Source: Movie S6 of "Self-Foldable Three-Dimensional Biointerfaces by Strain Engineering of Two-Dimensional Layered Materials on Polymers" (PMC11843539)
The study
The authors make thin films of a two-dimensional material (graphene, hBN or MoS2) on the polymer parylene-C that roll up into tubes ("microrolls") when released from the substrate, and test them as scaffolds for human heart muscle cells.

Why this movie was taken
It is the calcium recording for the MoS2 tubes. Cardiomyocytes derived from human induced pluripotent stem cells (line WTC-11) were seeded on the films, so that some cells are inside the tubes and others outside. The tubes have 8 × 8 µm pores every 40 µm. Live cells were loaded with Cal-520 AM (green, brighter when calcium rises) and filmed on a fluorescence microscope with a stage-top incubator. Single panel, no stimulus described. No clock or scale bar is visible in the frames supplied, and the frame interval is not stated.

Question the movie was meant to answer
What calcium activity, if any, do the cells show inside and outside the tubes, and how do brightness and timing compare between the two places?

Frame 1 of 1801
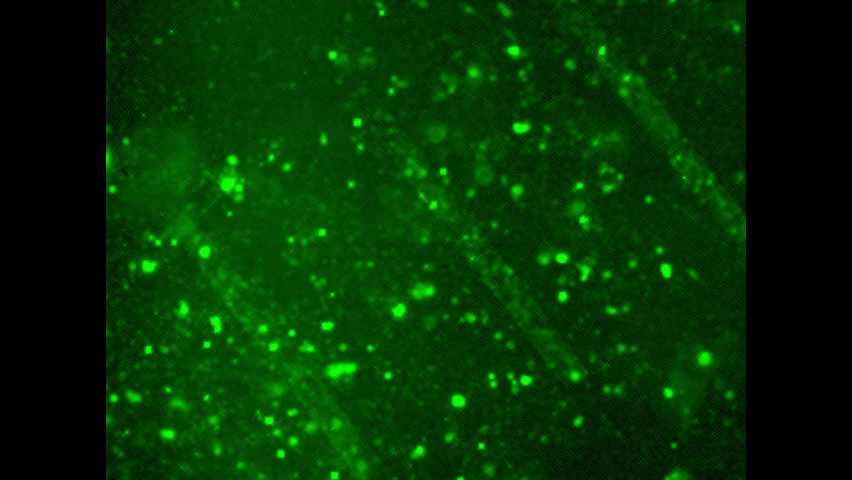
Human iPSC-derived cardiomyocytes sit here in two settings: some are enclosed in rolled films, probably the three faint, parallel diagonal bands, and others lie on the surface between them. In cardiomyocytes generally, an action potential opens L-type calcium channels, and the entering calcium triggers a larger release from the sarcoplasmic reticulum through ryanodine receptors. The cytosol fills within tens of milliseconds, the myofilaments contract, and SERCA and the sodium-calcium exchanger then clear the calcium. iPSC-derived cells often fire spontaneously, and gap junctions let neighbours fire together. Cal-520 should report each cycle as a brief flash, so the recording tests whether cells inside the rolls cycle at all, and whether they keep time with those outside.

In this frame the rolls give a dim, patchy signal, which could come from resting cells or from the film itself. The compact, bright bodies on and between the rolls are the best candidates for active cells: the study describes small, spontaneously firing spheroids in these cultures. Some may instead be rounded, stressed or dead cells, or debris that holds dye. One frame cannot sort them, because a body caught in mid-transient and one with trapped dye look alike. No broad, spread cell sheet stands out outside the rolls, but resting cells may simply be too dim to see.

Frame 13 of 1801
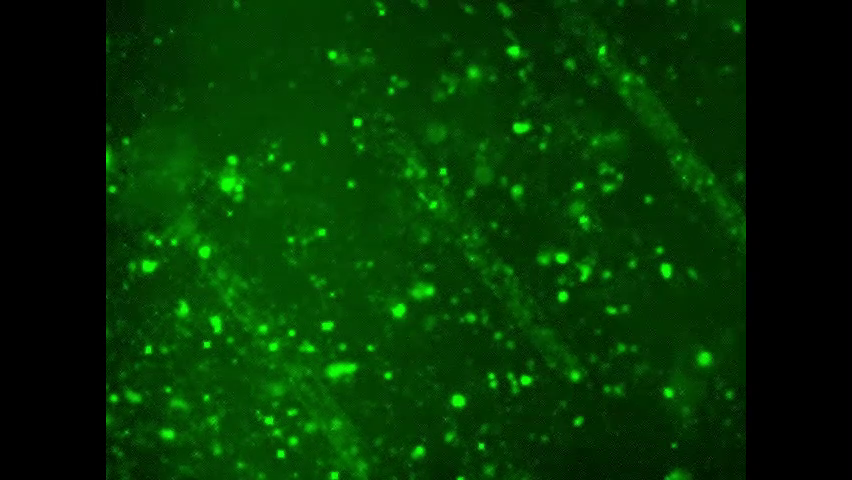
A small cell or cluster at the edge of the right-hand roll, where the smooth stretch begins, is losing Cal-520 signal: its brightness above the local background falls by about 40% over these twelve frames, while the bright body touching it stays level. A fall this quick, in one body only, is most likely the recovery limb of a calcium transient, with SERCA returning calcium to the sarcoplasmic reticulum and the sodium-calcium exchanger pumping some out. Image smoothing would have softened its neighbour as well.

The smooth and speckled stretches of the rolls themselves stay level and do not move, so the change belongs to this one body and not to the film or to a sheet of coupled cells. Most compact bodies between the rolls hold their brightness over so short a stretch, which fits cells between beats as well as inert, dye-filled debris. No upstroke is seen yet, so the rhythm cannot be judged.

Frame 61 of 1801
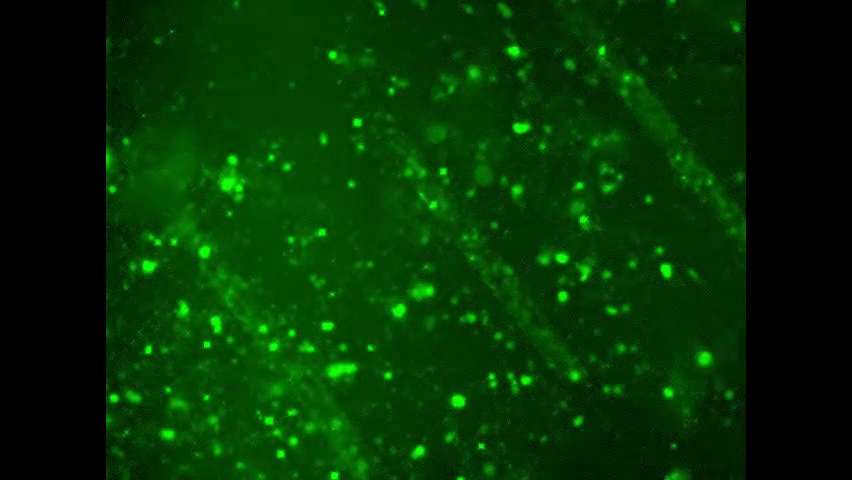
Several small cell bodies now give calcium transients. The body at the edge of the right-hand roll reaches its low point, brightens more than twofold above the local background between about frames 25 and 33, holds a plateau to about frame 45, and is well into its decay by frame 61. That fast rise and slower fall is what a triggered release followed by reuptake produces. In other iPSC-cardiomyocytes such transients need both L-type calcium entry and release from a SERCA-filled store [PMC3069979].

On the left-hand roll, a faint lobe attached to a bright body also flashes and recovers, starting near frame 25. A body at that roll's lower edge rises near frame 37, and an elongated bright body outside that roll near frame 17. These starts differ, so no shared wave passes between the bodies. One half of a paired body between the left-hand and middle rolls begins to brighten and does not recover in this interval. The smooth stretches of the rolls stay flat, so activity is confined to compact bodies, and no roll visibly moves.

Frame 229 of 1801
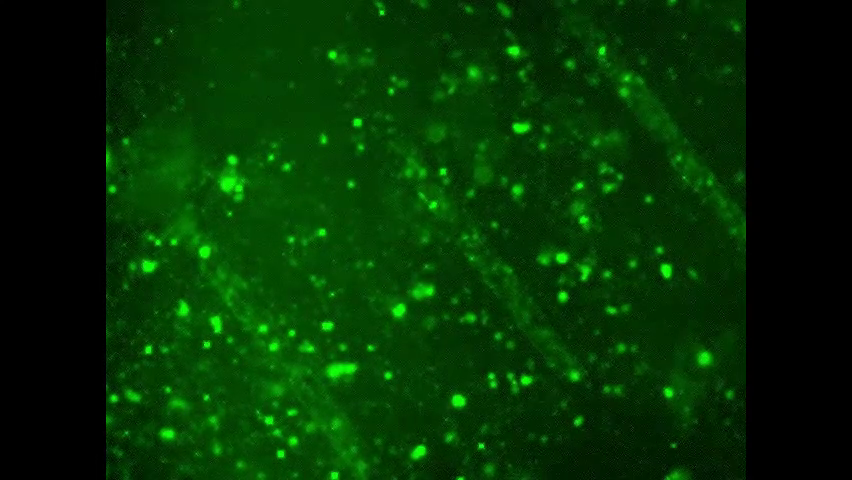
The cell body at the edge of the right-hand roll beats regularly, with four upstrokes about 44 to 52 frames apart and nearly equal peaks. A stable interval and height suggest a pacemaking cell or small spheroid that refills its calcium store fully between beats. The faint lobe on the left-hand roll also fires about four times, and the body at that roll's lower edge about three, each on its own schedule. The lack of shared timing points to separate clusters without working electrical coupling.

Outside, the elongated body beside the left-hand roll fires repeatedly with a less even rhythm. A large bright body beside the lower end of the middle roll behaves differently: its signal sinks until about frame 140, then climbs over about 40 frames. That is much slower than a beat, and may be a slow release or a weak clearance of calcium. In the paired body between the left-hand and middle rolls, the dim half rises in steps to match its partner by about frame 160, as if each release outran removal. The roll walls stay level and still.

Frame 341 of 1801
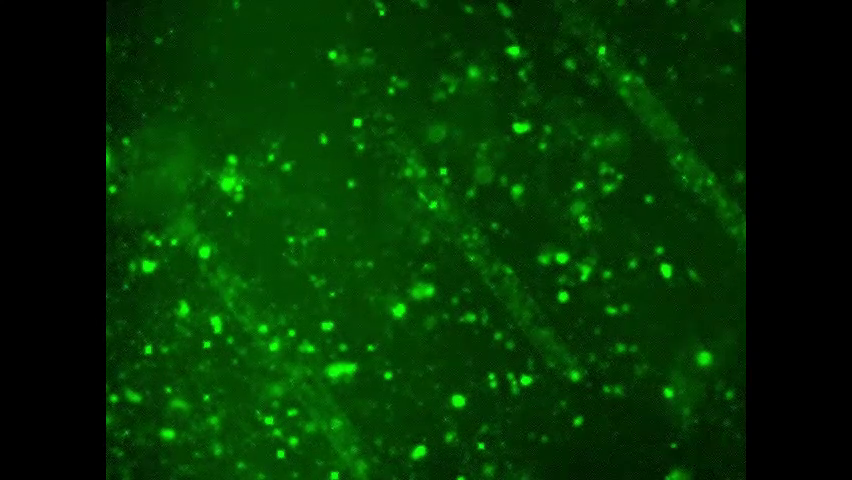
The beating bodies continue at their own rates. The one at the edge of the right-hand roll gives two more transients, about 48 frames apart, and is decaying at the end of the interval. The lobe on the left-hand roll gives about three, and the body at that roll's lower edge about two. Outside, the elongated body near that roll gives a clear, sharp rise around frame 309 followed by a slow fall. Repeated fast rise and slower decay in the same outlines supports cardiomyocyte calcium cycling in all four.

The large body beside the lower end of the middle roll falls again and then climbs steeply from about frame 313, its second slow elevation. It spends long periods high, so its calcium is cleared far more slowly than in the regular beater, or release is renewed before clearance ends.

The haze around a dim patch between the middle and right-hand rolls stays within its flicker, so a thin myocyte there, if present, shows no detectable beat. The smooth roll stretches stay flat as well, and nothing spreads from the active body at the roll edge into its neighbours.

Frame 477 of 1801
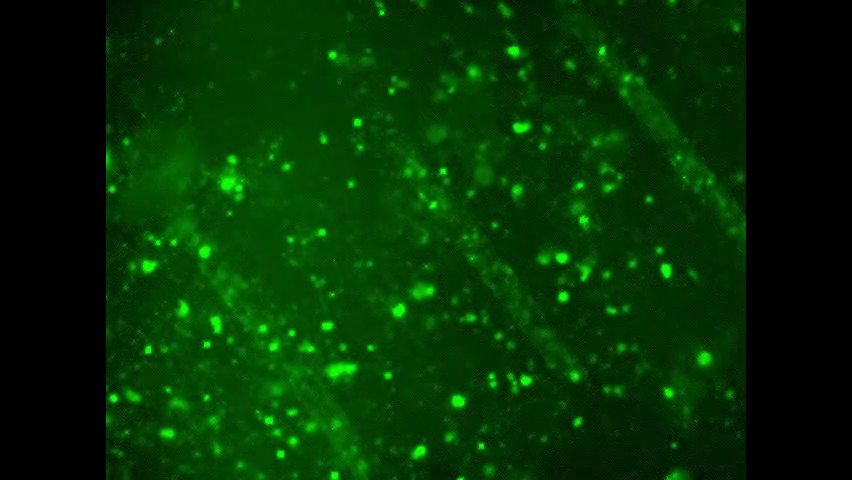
Calcium cycling goes on in the same compact bodies. The one at the edge of the right-hand roll gives three more evenly spaced transients. The left-hand roll's lobe gives about three and the body at its lower edge about four, while the elongated body outside that roll gives two. Beats in one body fall at no fixed delay from those in another, so they act as independent pacemakers and not as one tissue joined through gap junctions.

A bright body outside, at the edge of the field beyond the left-hand roll, reaches the end of a long decline and rises from about frame 417. This slow swing resembles that of the large body beside the middle roll more than a beat. Near the bright cluster above the left-hand roll, one small body instead loses over 40% of its signal between about frames 360 and 480 and does not recover. It may have lowered its calcium, leaked dye, or tilted out of focus.

The haze between the middle and right-hand rolls and the smooth roll stretches stay level within flicker.

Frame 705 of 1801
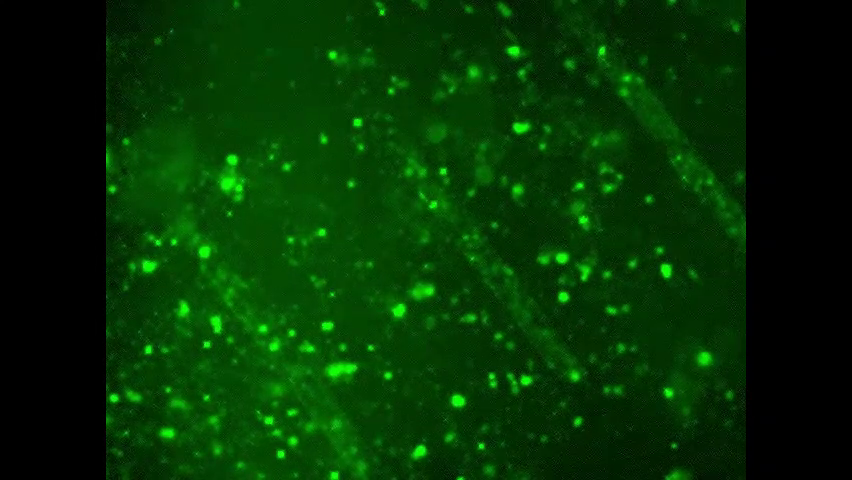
The roll-edge body on the right keeps its rhythm, with five transients at 44- to 48-frame intervals and no loss of peak height, so its pacemaker and calcium store are stable. The other beaters are less even. The lobe on the left-hand roll gives about six transients, at 32- to 48-frame intervals. The body at that roll's lower edge falls silent for about 90 frames, its signal sinking below earlier troughs, and then resumes near frame 565. A skipped or blocked beat, or a pacemaker that briefly failed to reach threshold, could explain the gap; the lower trough shows that calcium normally does not return to rest between its beats.

Outside, the elongated body near the left-hand roll fires four times. Just below a bright elongated body near the upper edge, between the middle and right-hand rolls, a small body brightens steadily without any beat. That could be calcium accumulating in a stressed cell, or the body settling into focus.

The smooth stretch of the right-hand roll stays flat beside the beating body, so it gives no sign of enclosed cells driven by that neighbour.

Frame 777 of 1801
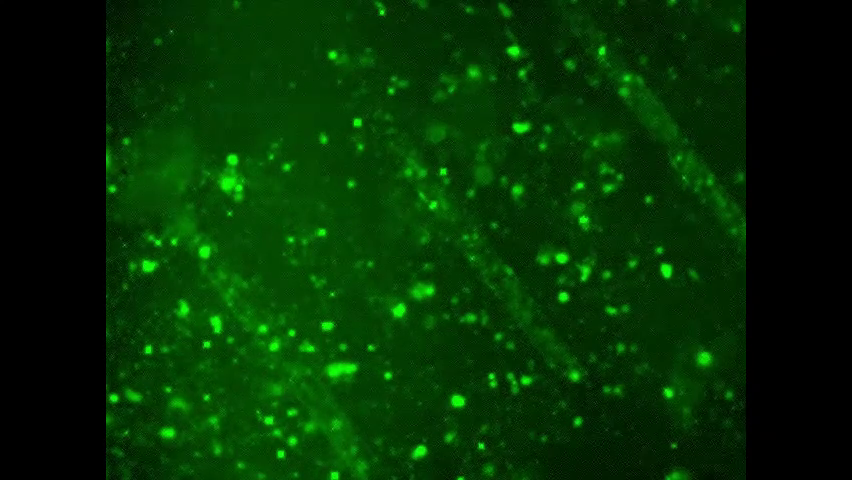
The beating continues over this shorter interval. The body at the edge of the right-hand roll gives one full transient near frame 733 and is rising into the next by frame 777. The lobe on the left-hand roll and the body at its lower edge each begin two, and the elongated body outside that roll gives one near frame 741. Activity is therefore present in bodies lying along the rolls and in one clearly outside, with no common start.

The large body beside the lower end of the middle roll is in one of its long declines and gives no beat. The small body near the upper edge, between the middle and right-hand rolls, goes on brightening slowly. A steady climb without recovery suggests that calcium entry or leak exceeds removal, but a slow change in focus could look the same.

The smooth and speckled roll stretches, the ring-like cluster and the haze beside the right-hand roll show no cycle. Quiet there may mean no loaded myocytes, so it says nothing specific about MoS2 or confinement.

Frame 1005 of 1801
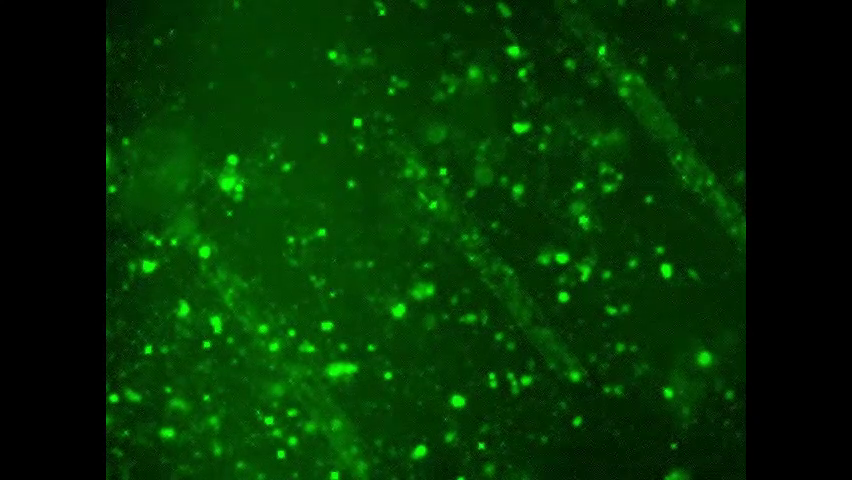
The roll-edge body on the right beats through the whole interval, with four complete transients and a fifth rising at the end, still about 46 frames apart. The body at the left-hand roll's lower edge runs faster for a while, with about six upstrokes and a raised trough, as if each beat begins before calcium has been fully cleared. The elongated body outside that roll does the opposite: after a beat near frame 805 it pauses for about 130 frames, its signal sinks, and then it fires again near frame 937. Faster firing with a higher floor and slower firing with a deeper floor are what limited clearance by SERCA and the exchanger would give.

Beside the lower end of the middle roll, the large body completes another slow elevation, rising from about frame 853. The small body near the upper edge, between the middle and right-hand rolls, is now about twice as bright above background as at the start, in an unchanged position, so its slow rise is real and not flicker.

The smooth stretches of the rolls remain flat, and no roll moves.

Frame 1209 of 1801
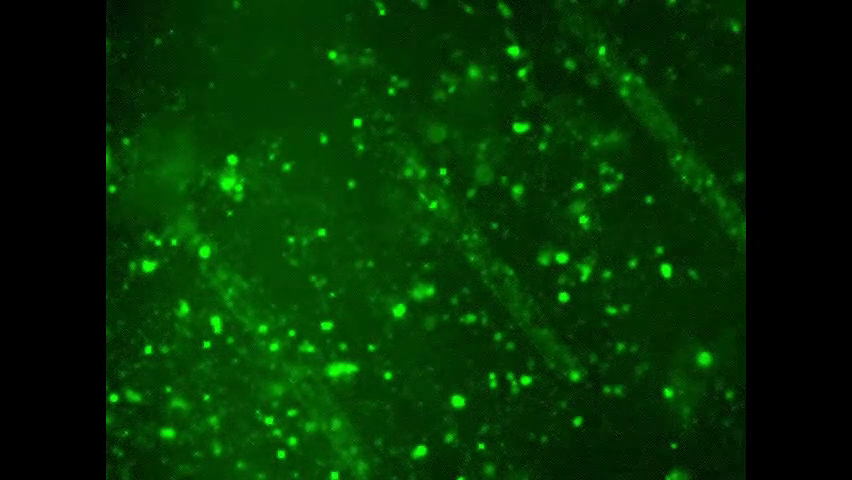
The body at the edge of the right-hand roll completes four more regular transients. The lobe on the left-hand roll gives about four, with intervals now as uneven as 24 to 60 frames or more, and the body at that roll's lower edge about four. The elongated body outside gives two. The contrast between one steady rhythm and several irregular ones, in the same medium and at the same time, suggests differences within each cluster, such as pacemaker strength or cell number, and not a change in the bath.

The large body beside the lower end of the middle roll climbs again from about frame 1009 and then stays high. The small body near the upper edge, between the middle and right-hand rolls, is still brightening, but more slowly, as if calcium gain and removal, or a change of focus, were approaching a new balance.

The smooth stretch of the middle roll, the dim round bodies and the haze beside the right-hand roll keep their levels within flicker, so no beat is detected there.

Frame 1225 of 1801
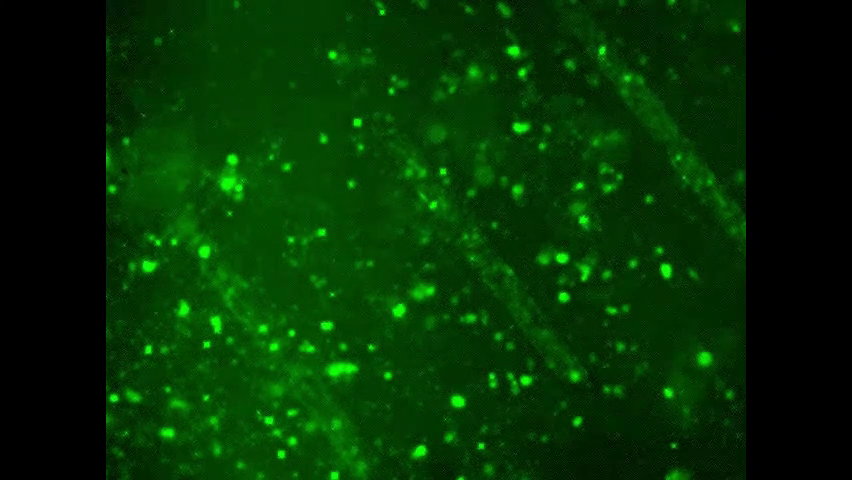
Over these sixteen frames different cell bodies are caught in opposite phases. The one at the edge of the right-hand roll fades to its low point, the recovery half of its cycle. The elongated body outside the left-hand roll brightens sharply near frame 1221, and the lobe on that roll stays at its trough. One body clearing calcium while another releases it shows directly that no single wave or shared pacemaker sets their timing, as gap-junction coupling would require.

A faint lift in signal across the open area between the left-hand and middle rolls follows no cell outline, and is more likely a background or compression change than release. The diffuse patch near the upper end of the left-hand roll shows no cycle of its own, nor do the smooth roll stretches. No roll moves.

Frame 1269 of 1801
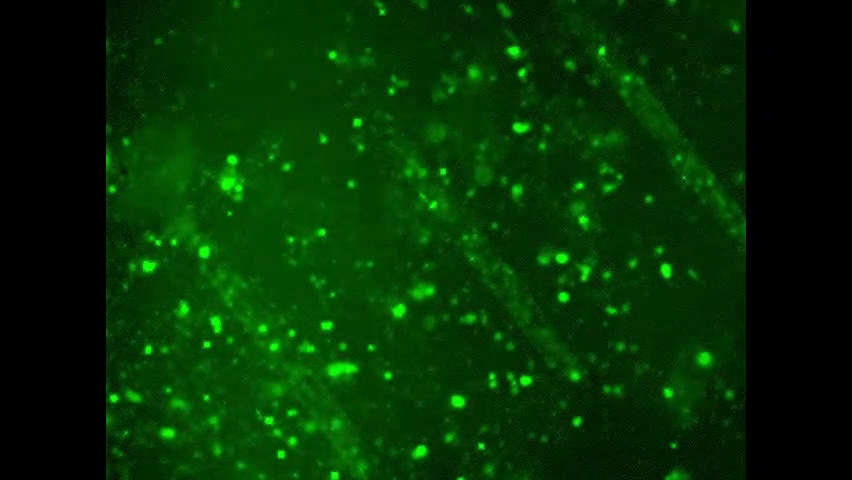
The body at the edge of the right-hand roll runs through one whole cycle here: a rise near frame 1233, a plateau, and a return to its low point by frame 1269. Moments a few tens of frames apart can therefore catch it bright or dim by chance. The lobe on the left-hand roll starts a transient almost together with it, near frame 1229, but the two do not keep step in other intervals, so this is coincidence and not conduction between rolls. The body at the left-hand roll's lower edge rises only at the end, while the elongated body outside that roll is recovering.

The faint haze beside the upper part of the right-hand roll varies only within flicker, and it does not follow the active body next to it, so it does not count as a beating thin myocyte. The smooth stretch of that roll stays level as well. Either it holds no loaded, excitable cells, or it is not coupled to the beater at its edge.

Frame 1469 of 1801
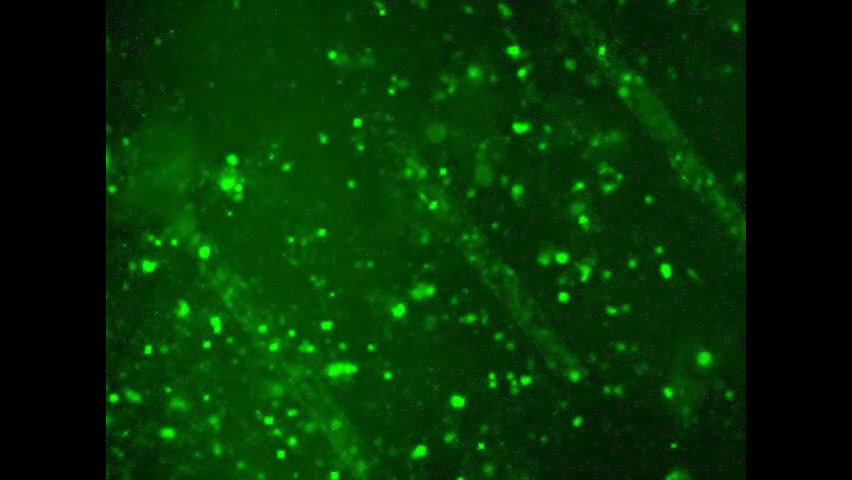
The small body at the edge of the right-hand roll beats on, with four complete transients and a fifth rising at the end. Its peaks are as high as in the earliest beats, so neither dye loss nor a falling calcium store is weakening it. The lobe on the left-hand roll runs faster, about six transients at 28- to 44-frame intervals. The body at that roll's lower edge slows to two, with long decays that carry its signal to its lowest level so far. Two bodies beside one roll thus change rate in opposite directions, which argues against a shared influence such as temperature or medium.

Outside, the elongated body fires about three times. The body at the edge of the field beyond the left-hand roll completes a slow fall and climbs again after about frame 1400, and the large body beside the middle roll drifts down. The small body near the upper edge, between the middle and right-hand rolls, remains at its new high level.

The smooth stretch beside the regular beater stays flat, so no wave passes along the roll.

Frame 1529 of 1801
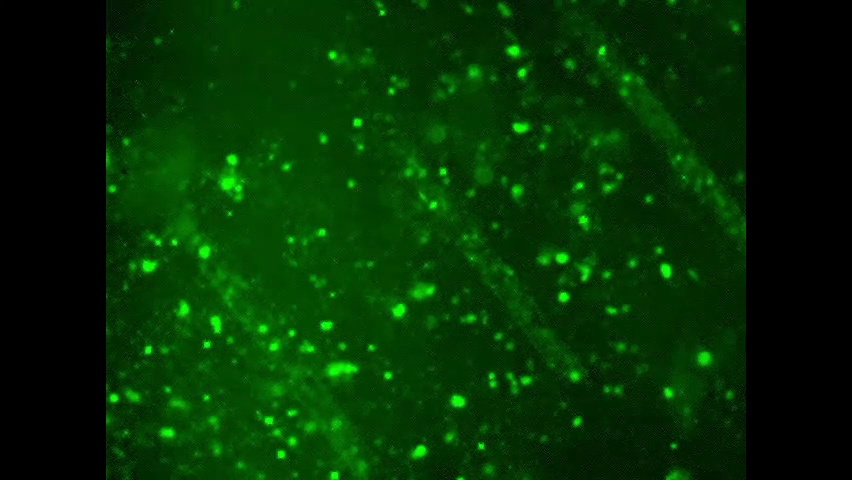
The roll-edge body on the right finishes the decay of one transient and completes another that rises near frame 1509, again holding its interval. Neighbouring cells a few micrometres or tens of micrometres along the roll do not follow, so its calcium stays within one cell or one tight cluster. The lobe on the left-hand roll and the body at its lower edge each give about two transients, and the elongated body outside that roll is firing again at the end.

The large body beside the lower end of the middle roll continues a long decline. Its signal falls for well over 100 frames with only small ripples, far slower than the decay of the regular beater, which suggests weak clearance or a non-cardiac cell type.

The haze between the middle and right-hand rolls keeps its level within flicker, the ring-like cluster is steady, and no roll moves.

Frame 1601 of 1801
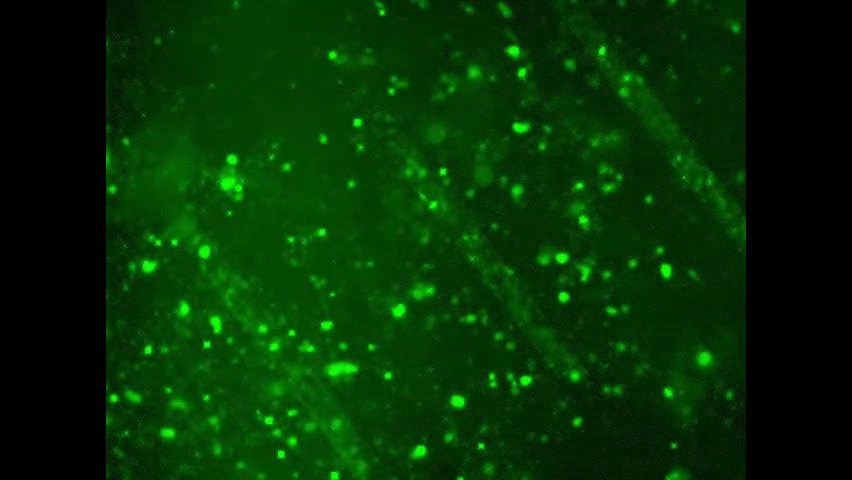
The body at the edge of the right-hand roll gives one complete transient, near frame 1553, and is high in the next by frame 1601. The lobe on the left-hand roll does the reverse: it rests at its low level from about frame 1530 and fires again only at the end, a gap of roughly 90 frames between upstrokes. A pause with calcium held at rest, followed by a normal-sized beat, looks like a pacemaker that was slow to reach threshold and not like an emptied store.

Outside, the elongated body near that roll fires once, and the large body beside the lower end of the middle roll ends its decline with a steep rise from about frame 1565. That makes five clear slow elevations since the start.

The haze beside the right-hand roll and a second diffuse patch, beside a bright round body beyond the lower end of the middle roll, stay within flicker. Both fit resting cells, out-of-focus cells or trapped dye.

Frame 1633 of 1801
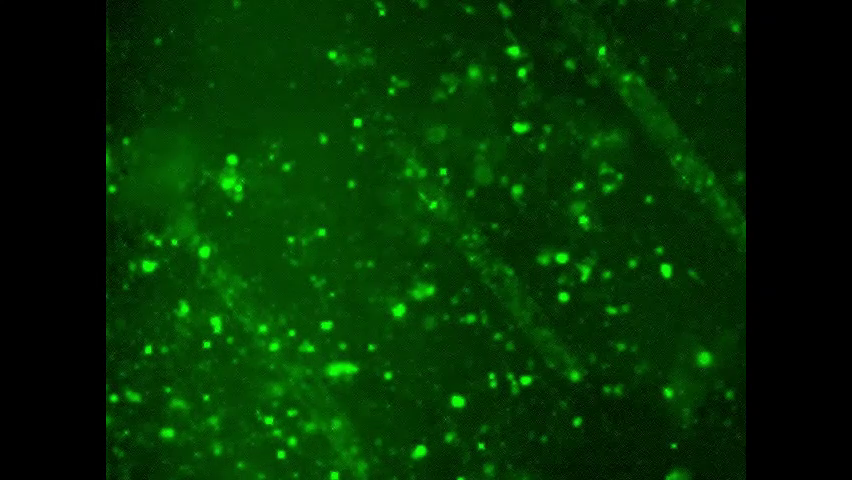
The body at the edge of the right-hand roll starts near its peak and fades to its low point by the end: the plateau and recovery of one calcium transient, with the same shape as its many earlier beats. The lobe on the left-hand roll flashes and recovers in the same interval, and the body at that roll's lower edge rises near frame 1617, while the elongated body outside that roll is decaying. Again the bodies share no common phase.

The bright neighbour touching the right-hand beater keeps its level, and so does the smooth stretch of the roll below it, so the fading is calcium being cleared from one body and not image smoothing. The ring-like cluster and the haze beside that roll also hold steady, and no roll moves. Calcium cycling in these bodies is thus strong enough to see, while any cycling in the extended parts of the rolls is too weak to resolve or absent.

